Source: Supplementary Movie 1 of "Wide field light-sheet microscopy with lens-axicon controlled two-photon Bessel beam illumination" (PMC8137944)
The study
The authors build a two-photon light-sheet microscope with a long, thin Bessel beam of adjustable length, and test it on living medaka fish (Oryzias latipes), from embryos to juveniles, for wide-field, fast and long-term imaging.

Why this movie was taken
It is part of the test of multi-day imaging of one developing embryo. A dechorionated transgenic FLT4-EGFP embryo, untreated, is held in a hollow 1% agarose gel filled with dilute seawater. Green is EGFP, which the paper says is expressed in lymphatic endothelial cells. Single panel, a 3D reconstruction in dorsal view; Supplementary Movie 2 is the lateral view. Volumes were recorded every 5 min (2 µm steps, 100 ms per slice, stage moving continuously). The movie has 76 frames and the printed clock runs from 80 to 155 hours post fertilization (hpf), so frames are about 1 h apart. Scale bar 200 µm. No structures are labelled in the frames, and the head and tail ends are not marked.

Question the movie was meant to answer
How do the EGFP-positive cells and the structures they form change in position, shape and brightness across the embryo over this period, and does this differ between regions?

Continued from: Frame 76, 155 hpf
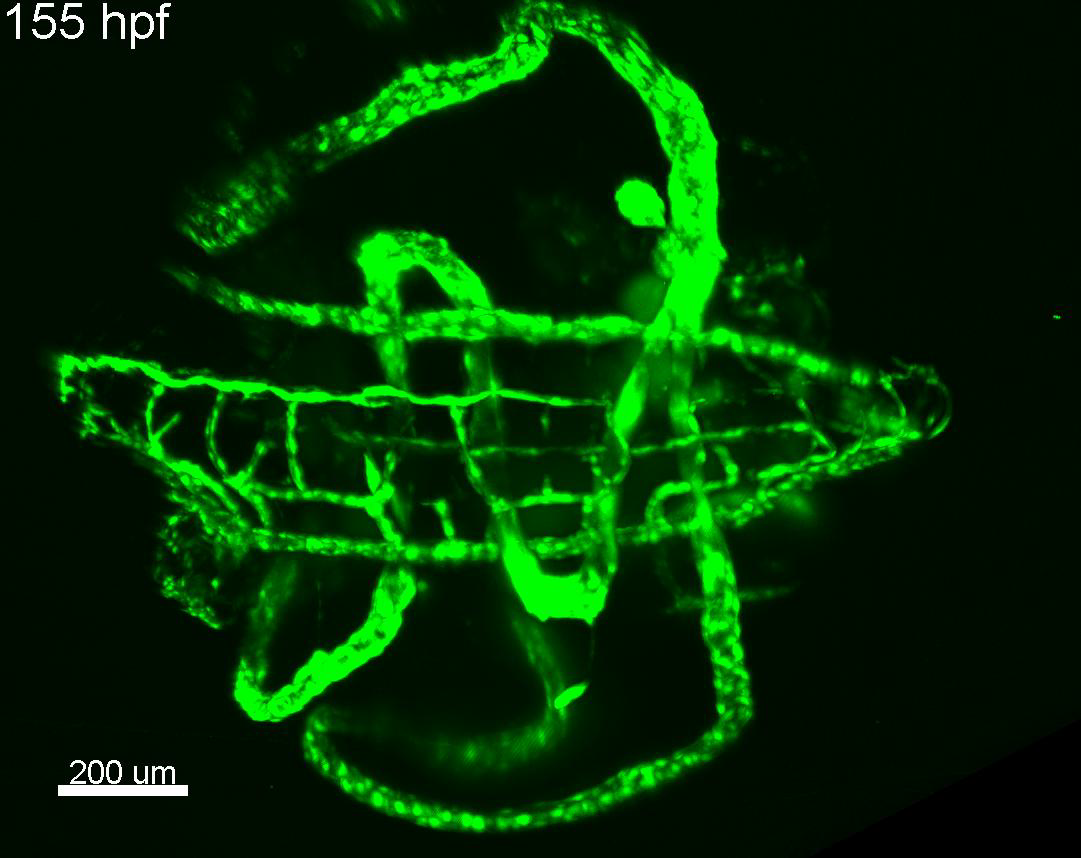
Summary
The embryo's FLT4 reporter outlines two systems with different dynamics: trunk vessels that assemble from small groups of cells, and broad veins over the yolk. At 80 hpf the veins and one axial tract are well developed. The trunk then lengthens: mid-trunk branches slide toward the plexus end and spread apart by about 60% between 88 and 134 hpf, then stop spreading. Beside the axis, a short double row of cells already present at 80 extends as a slender strand, closes its gaps by 114, passes the crossing vein by 134, and widens from about 15 to 35 µm into a tube by about 150. Axial branches, meanwhile, send out arms that join into a ladder. Some connections fail: one tip bridge breaks by 103, a thick branch withdraws from the tip line by 124, and a basal sprout shrinks by 127. The tip vessel, linked near the plexus by 98, thickens outward, nearly stalls from 136 to 148, then advances again to 155. A deeper thread midway up the branches becomes a long line by 145. The yolk veins remain continuous throughout. From 144 the yolk rocks beneath a nearly still trunk and reverses after about 150, probably through body or yolk-sac movement. Lymphatic identity, flow and VEGF-C signalling are not shown.

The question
Partly answered. Position and shape clearly change, and regions differ. The trunk gains the strand (80, 98, 134 and 152 hpf) and a largely connected ladder (98 against 134 and 155), so local assembly dominates there, on top of steady lengthening that moves branches and nearby veins together until about 134. Yolk veins loop, fold and shift by hundreds of micrometres with their cells (134, 145 and 155), so movement dominates. Brightness is answered only weakly: the whole display fluctuates, although the tip vessel brightens relative to neighbouring branches between 124 and 134. Migration, division and late reporter activation cannot be separated, and some early shape changes were turning. Without a second marker, EGFP-positive vessels cannot be sorted into veins and lymphatics.

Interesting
The strand ends as a tube as wide as the axial tract on the other side, with thin branches running toward the tip vessel. That favours a later-forming counterpart of the tract, perhaps a vein, over a thin lymphatic; assembly is fairly certain, identity is not. The midway thread is the better-placed lymphatic candidate, since zebrafish lymphatic precursors gather midway up the trunk [PMC8205915], but its depth is uncertain. Tracking photoconverted cells, with Prox1 staining and a flow tracer, would test both.

The tip vessel thickens in steps, pausing just past one branch for about 12 h. Branches may supply cells or flow that stabilizes each segment. The pattern is moderately certain, the cause a guess. A nuclear reporter with a constant second colour would separate cell addition from promoter activity; slowing the heart would test flow.

The yolk veins look slimmer by 155 than at 80, by perhaps a third, which qualifies my "intact tubes" description. Declining yolk flow or yolk shrinkage could narrow them; tilt or different segments in view could mislead, so confidence is low. Cross-sections from the 3D volumes, blood-speed measurements and yolk volume would test it.

